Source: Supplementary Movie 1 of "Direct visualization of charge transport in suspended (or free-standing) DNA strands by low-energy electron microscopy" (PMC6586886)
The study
The authors image free-standing DNA strands with low-energy electrons, which cause little radiation damage and are very sensitive to local electric potentials, to examine structure and charge together. There are no cells; the sample is purified single-stranded DNA (ssDNA), its thymines labelled with osmium, stretched as single strands or bundles over holes in a lacey carbon film.

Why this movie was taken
It is a time series of one region under continuous electron exposure. Each greyscale frame is an in-line hologram (interference pattern), not a direct picture. Locally brighter signal is read as positive charge, darker as negative charge. A shift of source or sample also moves the image, greatly magnified. Single panel, recorded at 25 frames per second; if this is Movie 1, electrons of 215 eV and 10 nA current. No clock, labels or scale bar are visible in the frames supplied.

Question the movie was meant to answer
Does hologram intensity along the DNA fibers and the carbon support change over time, and if so, where?

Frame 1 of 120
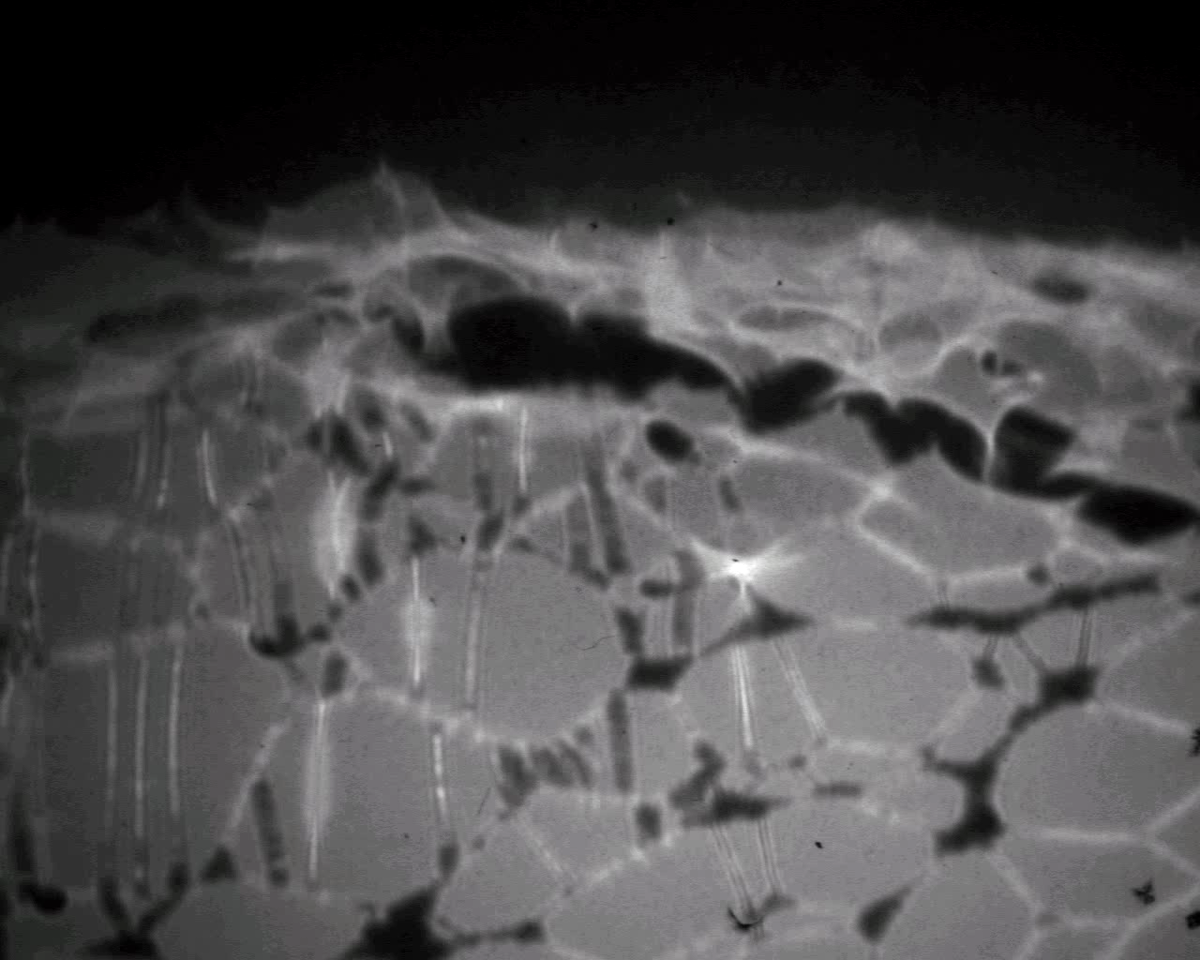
The specimen is purified single-stranded DNA, stretched singly or in bundles across the holes of a lacey carbon film, with osmium on its thymines. In solution each phosphate of the backbone carries a negative charge, screened by counterions and water. Here the strands are dry and in vacuum, so their net charge depends on retained ions, on electrons captured or knocked out by the beam, and on how well charge drains into the carbon. A positive strand pulls passing electrons inward and looks bright, while a negative one repels them and looks dark. The movie probes whether this balance shifts under continuous exposure.

At the start, charge already appears uneven. Many fibers run nearly parallel between carbon ribs, probably aligned by flow or drying during preparation. Some are bright, and a few have a wide glow at mid-span that fades toward the carbon anchors, as expected if positive charge collects where drainage is poorest. Others form broad dark bands, suggesting negative charge, although thick bundles could also block electrons. Many carbon ribs are bright too, most strongly at one star-shaped junction with bright fibers below it; the dark patches at other junctions may be negative or simply thick carbon. One frame cannot show whether any of this is stable.

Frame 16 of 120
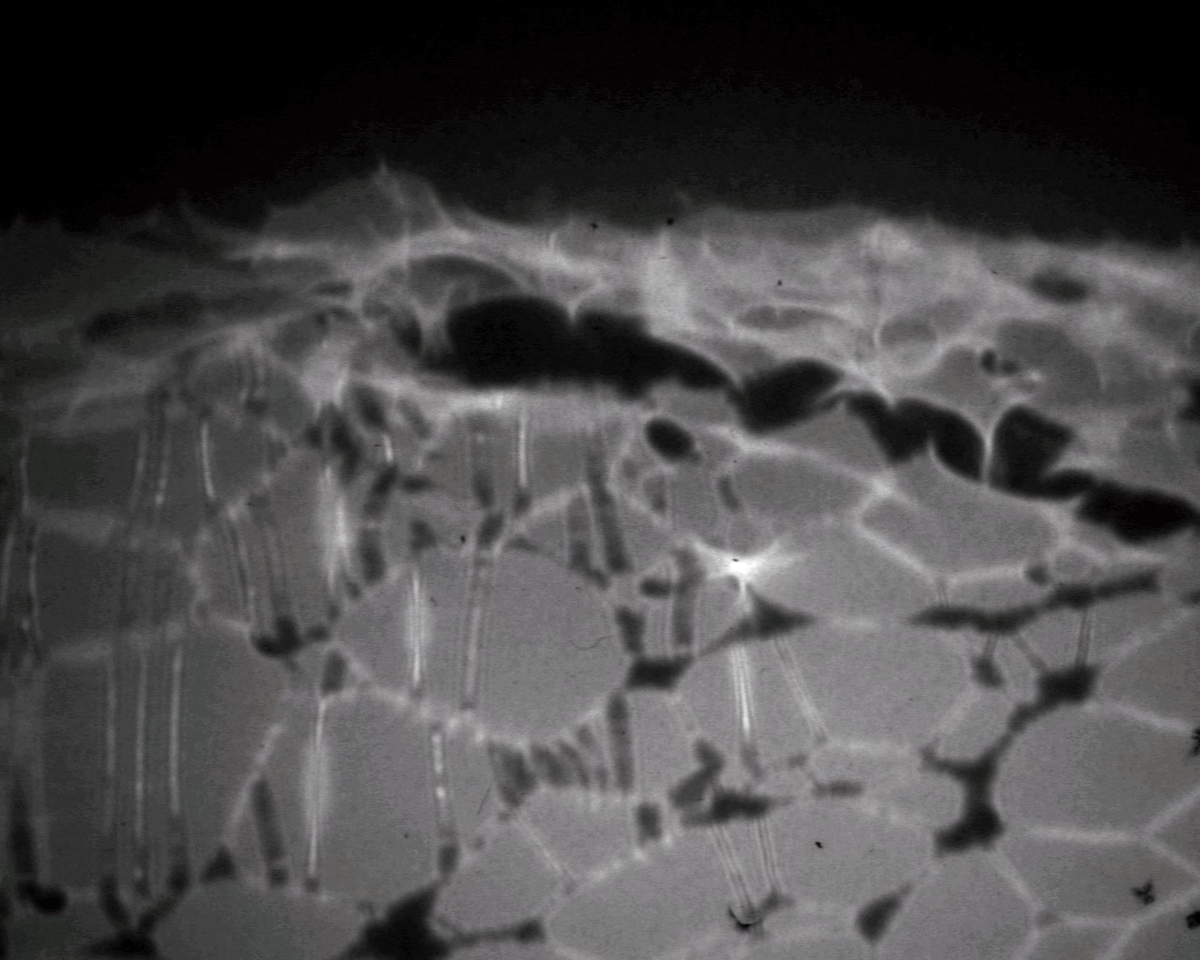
Over roughly 0.6 s at the stated frame rate, the DNA and carbon largely keep their charge pattern: the star-shaped junction stays bright, the dark bundles stay dark, and no strand visibly breaks or detaches. Such persistence suggests that beam charging and drainage are already near balance, or that the contrast comes partly from fixed structure.

The exceptions are a few suspended strands whose mid-span glow widens, narrows and changes brightness between frames, while their ends stay on the carbon. These changes reverse, so they show no steady build-up of charge. Charge that is gained and lost intermittently could produce them. But a strand clamped at both ends and vibrating would also look widest at mid-span, through blur within each exposure, so my earlier reading of the glow as positive charge was too narrow. Motion of the whole sample or source is unlikely to explain it, because neighbouring strands and ribs hold steady.

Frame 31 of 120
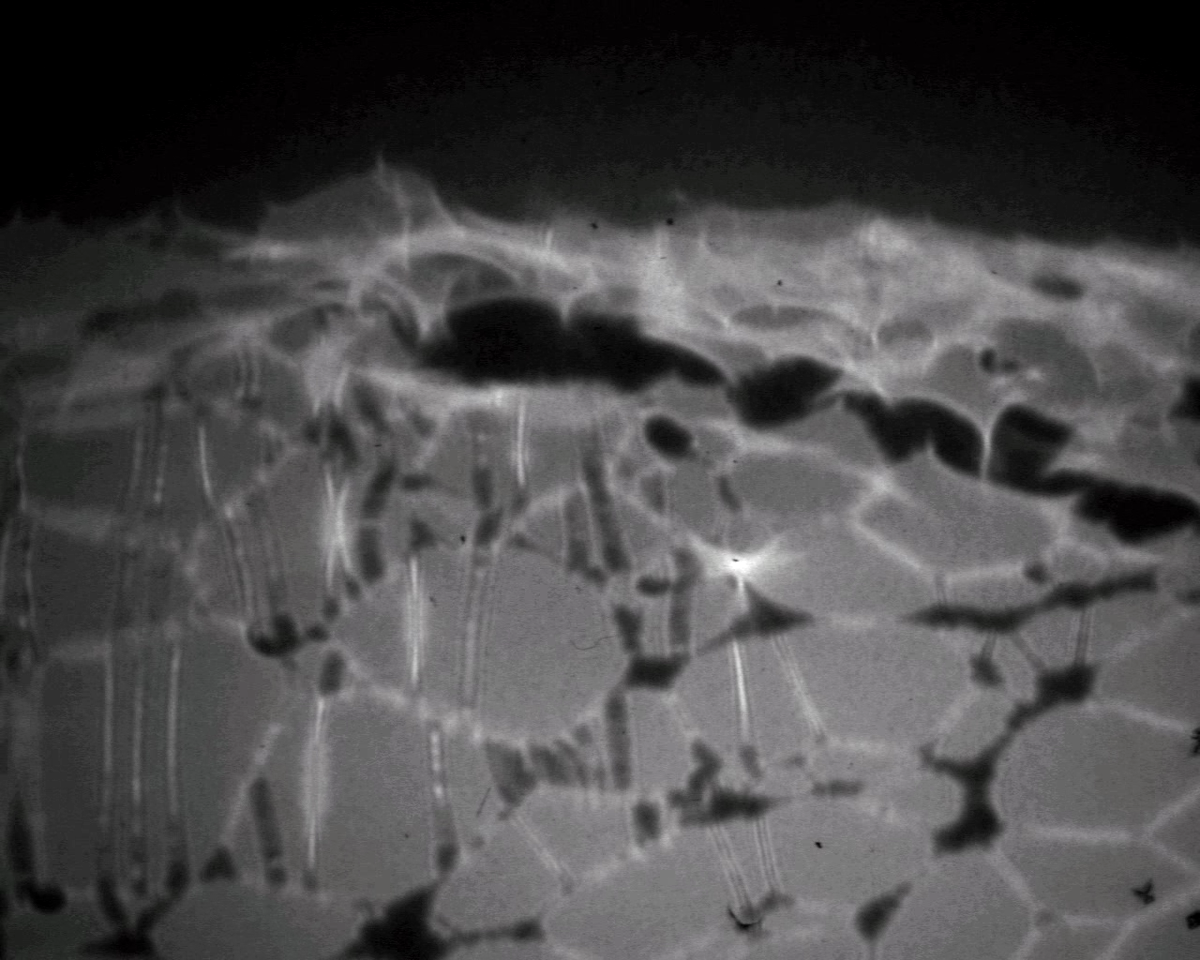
The suspended DNA keeps fluctuating without any lasting change in charge. Through about another 0.6 s of beam, bright strands and the star-shaped junction stay bright, dark bundles stay dark, and no strand visibly breaks. There is still no sign of progressive charging or damage.

The strand with the wide glow between the upper ribs is the most informative. Its haze is diffuse in most of these frames but now resolves into fine lines that seem to meet and spread apart. This favours movement of a strand, or of several loosely bundled strands, over a cloud of charge, although fluctuating charge could be what drives the motion. Below the star junction, a paired bright line has narrowed toward a single one, which may mean less motion or strands lying closer together.

Near the film's outer edge, the carbon and the leftmost strands also shift slightly, more than the ribs elsewhere. Part of the support may therefore be flexing, so my earlier view that the surroundings hold steady was too broad.

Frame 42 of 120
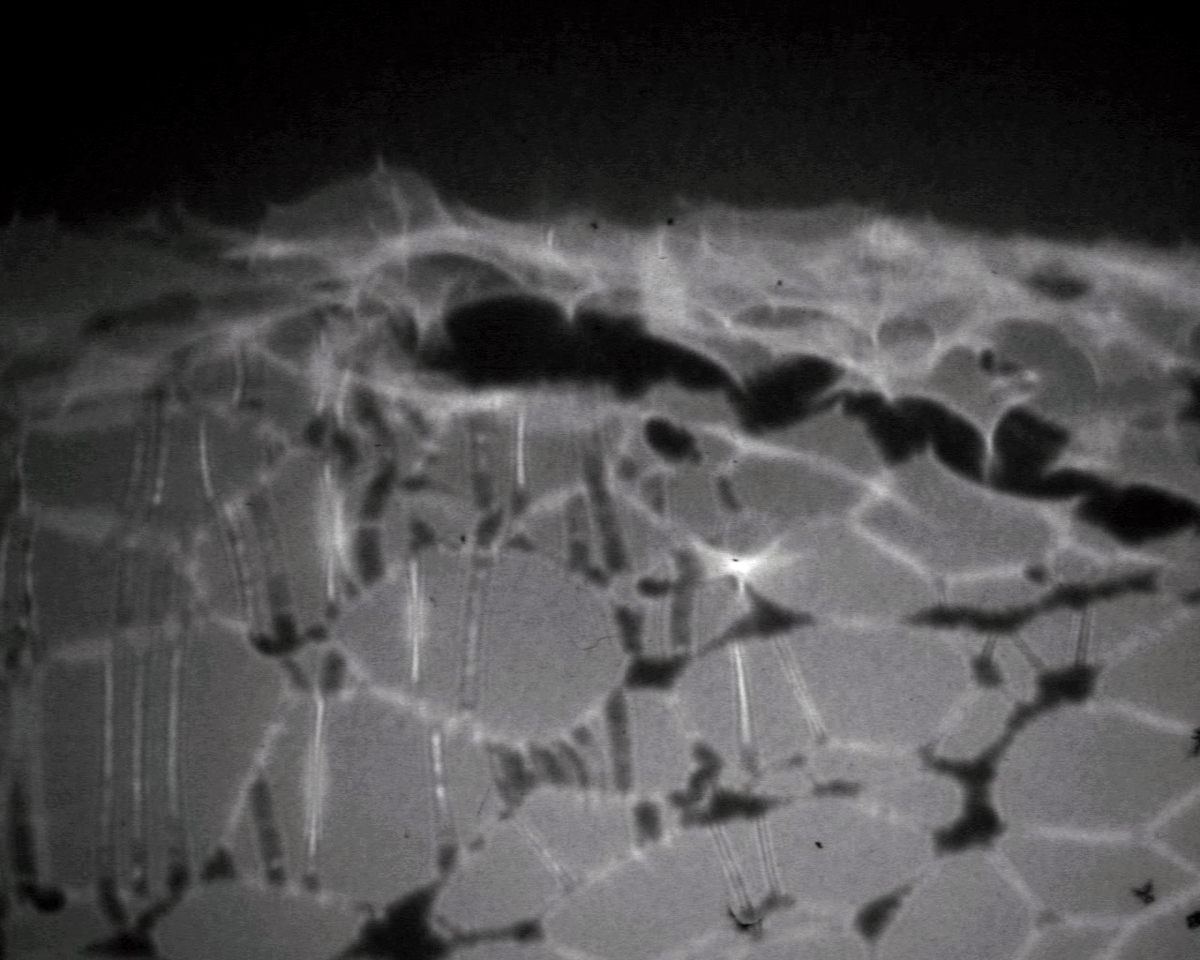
The suspended DNA keeps moving or exchanging charge locally, with no net drift, over roughly another 0.4 s of beam. The bright star junction, the bright strands below it and the dark bundles all keep their contrast, so nothing suggests that positive or negative charge is accumulating, and no strand visibly breaks.

The upper strand that had resolved into fine lines blurs back into a haze, so that separation was transient. The bright strand across the large central hole tightens almost to a single line about 0.2 s into the interval, then spreads into a mid-span glow again within about 0.1 s, while its ends stay on the carbon. Strands a short distance away remain sharp, which points to individual slack or tension, or local charge, rather than a change in the whole beam.

Near the outer edge, carbon folds again shift slightly around the large dark area, and a paired line close by now looks more like one. Probably the support there is loosely held and flexes, carrying attached DNA with it; heating or electrostatic forces could drive this, but the frames cannot separate them.

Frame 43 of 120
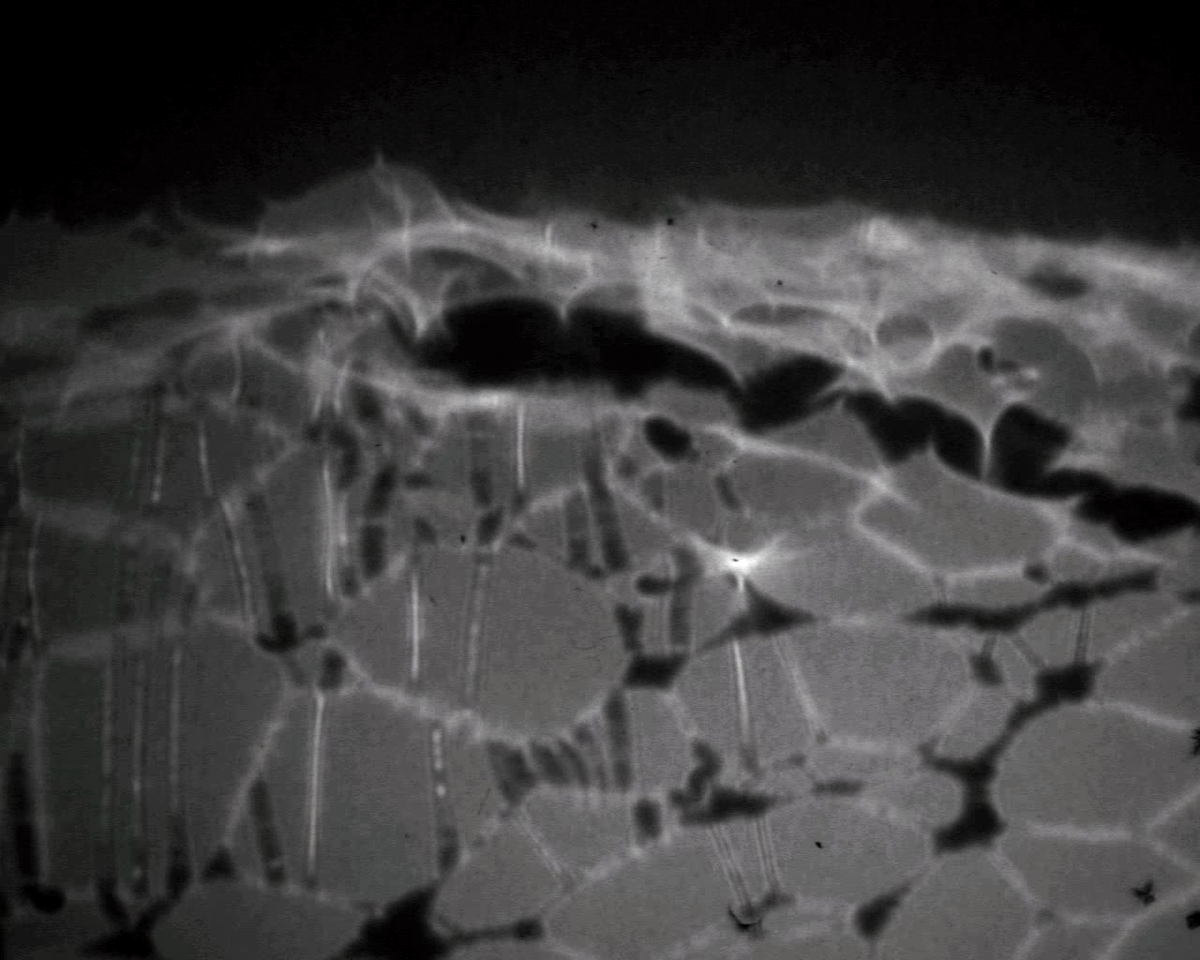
Several suspended DNA strands lose most of their mid-span glow together within one frame, about 0.04 s at the stated rate, just as the electron beam changes. The strand across the large central hole and the one in the hole below and to its left both collapse from a broad haze to a sharp bright line, while the upper hazy strand narrows into finer lines. Their anchors hold. The lines brighten relative to the hole around them as the haze goes, so their signal has largely been gathered into the line rather than lost. That fits a strand swinging less during each exposure better than a sudden loss of positive charge, though partial discharge remains possible.

Every open hole dims in the same frame, by about 15% on the right, 20-25% near the centre and 30% on the left, while the outer carbon margin keeps its brightness. The emitted beam has therefore probably redistributed, and not just weakened. The image also jumps slightly, more at the loose margin than farther in. A mechanical jolt, or a drop in the electron dose that heats, charges and perhaps shakes the strands, could each explain the simultaneous quieting. A nearby strand keeps its row of bright beads, consistent with fixed structure or trapped charge.

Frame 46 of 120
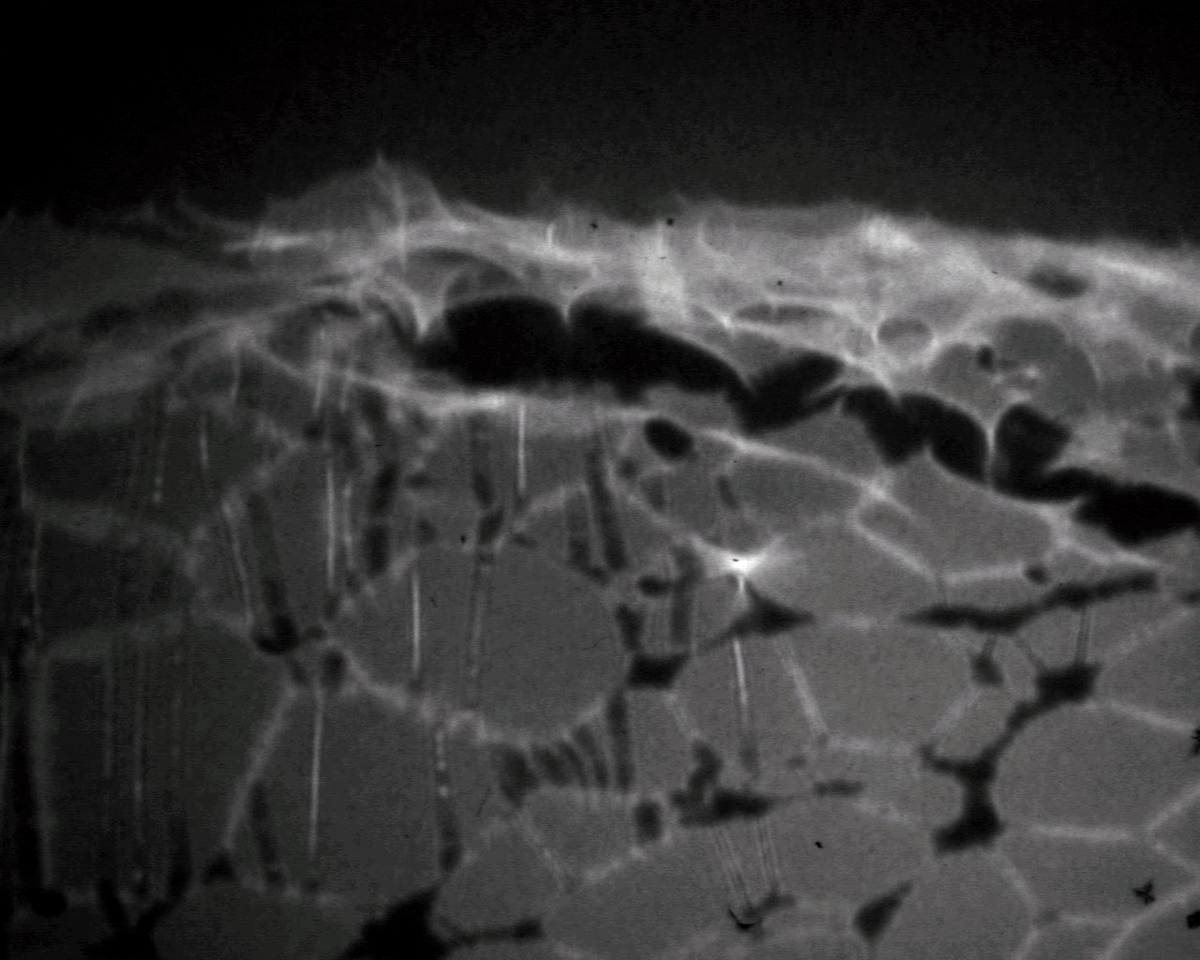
The DNA strands settle in two steps rather than one. Over about 0.12 s the strand in the hole below and left of the large central one regains a mid-span haze, then returns to a thin line, while the strand across the central hole stays narrow. The upper hazy strand blurs before resolving into two lines, one straight and one beaded, which suggests at least two strands or sub-bundles that move and separate. All stay attached at their ends, so motion under tension still explains this better than steady charging, though brief gain and loss of charge is not excluded. The carbon rib along the inner side of the dark gap also tightens from a broad band toward a thin line, so the nearby support has become quieter too.

The final narrowing again coincides with dimming of the left and central areas, open holes included, by about 25-40%, while the outer margin brightens. Measured against the dimmer holes the haze is still nearly absent, so it has not merely become too faint to see. In other work, stronger electron beams drove charge-related oscillation of suspended nanowires (PMC13726101), so less beam on these strands may mean less vibration here; that remains a guess. The beaded strand below the central hole keeps its beads in place, again favouring fixed structure or trapped charge.

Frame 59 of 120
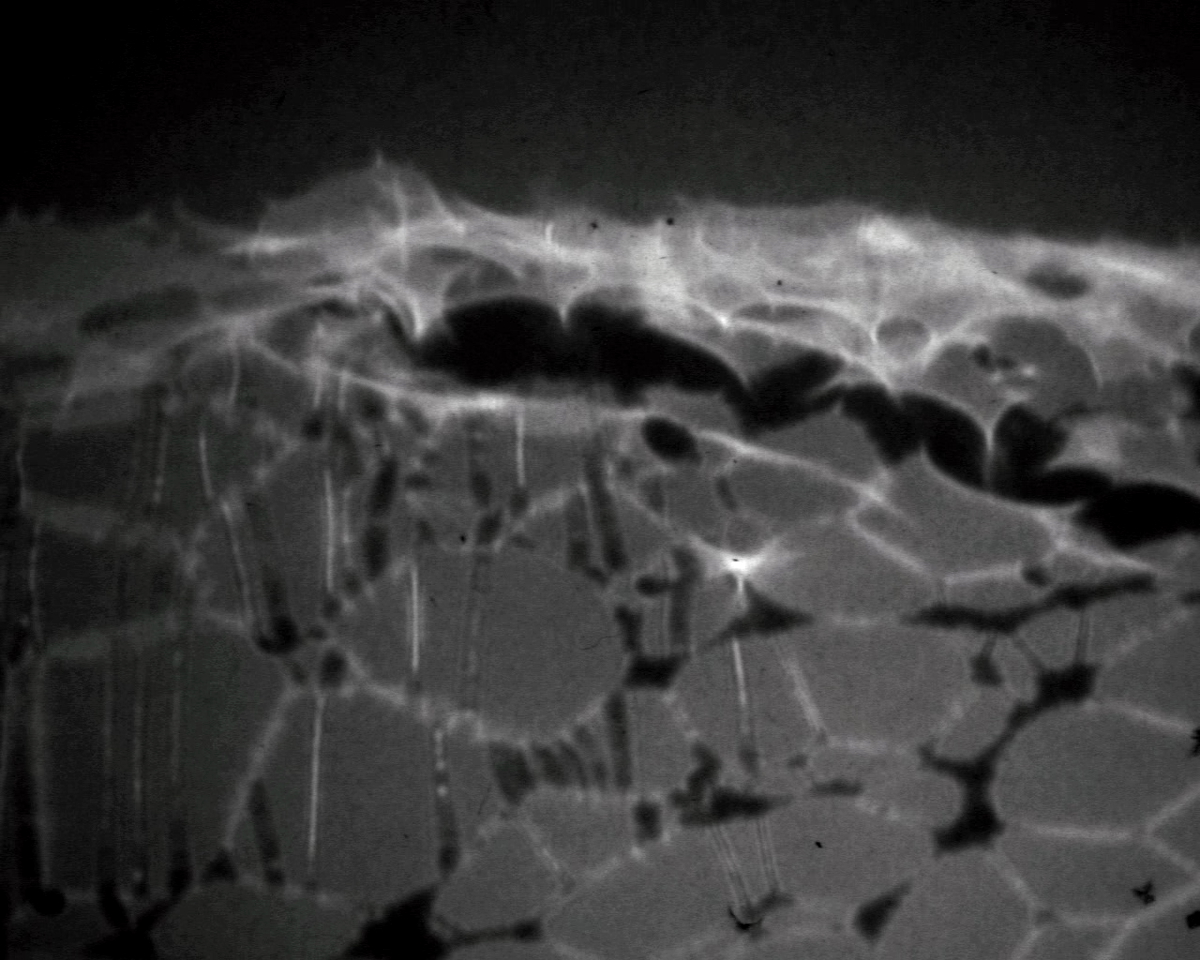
Two DNA strands now hold a new, quieter state, the first lasting change in the movie. Over roughly 0.5 s the strand across the large central hole and the one below and to its left remain narrow and bright, with only a faint flanking glow near the end, where before the beam change they were wide almost continuously. The upper pair differs: it draws together into a mid-span haze and then returns to fine lines, so the strands are not equally quiet. The left holes regain only a small part of their lost illumination, so this interval cannot show whether the wide halos would return under a full beam. The quieting probably reflects altered tension, jolted support or weaker driving by the beam, though partial discharge is possible.

The carbon flexes too: near the film's outer edge, folds beside the dark gap alternate between angular and rounded outlines, while inner ribs barely shift. A loosely held margin, perhaps driven by heating or electrostatic force, fits this better than whole-sample drift. The star junction's flare fluctuates but stays bright, dark bundles stay dark and the beads stay in place, so nothing shows progressive charging, and no strand visibly breaks.

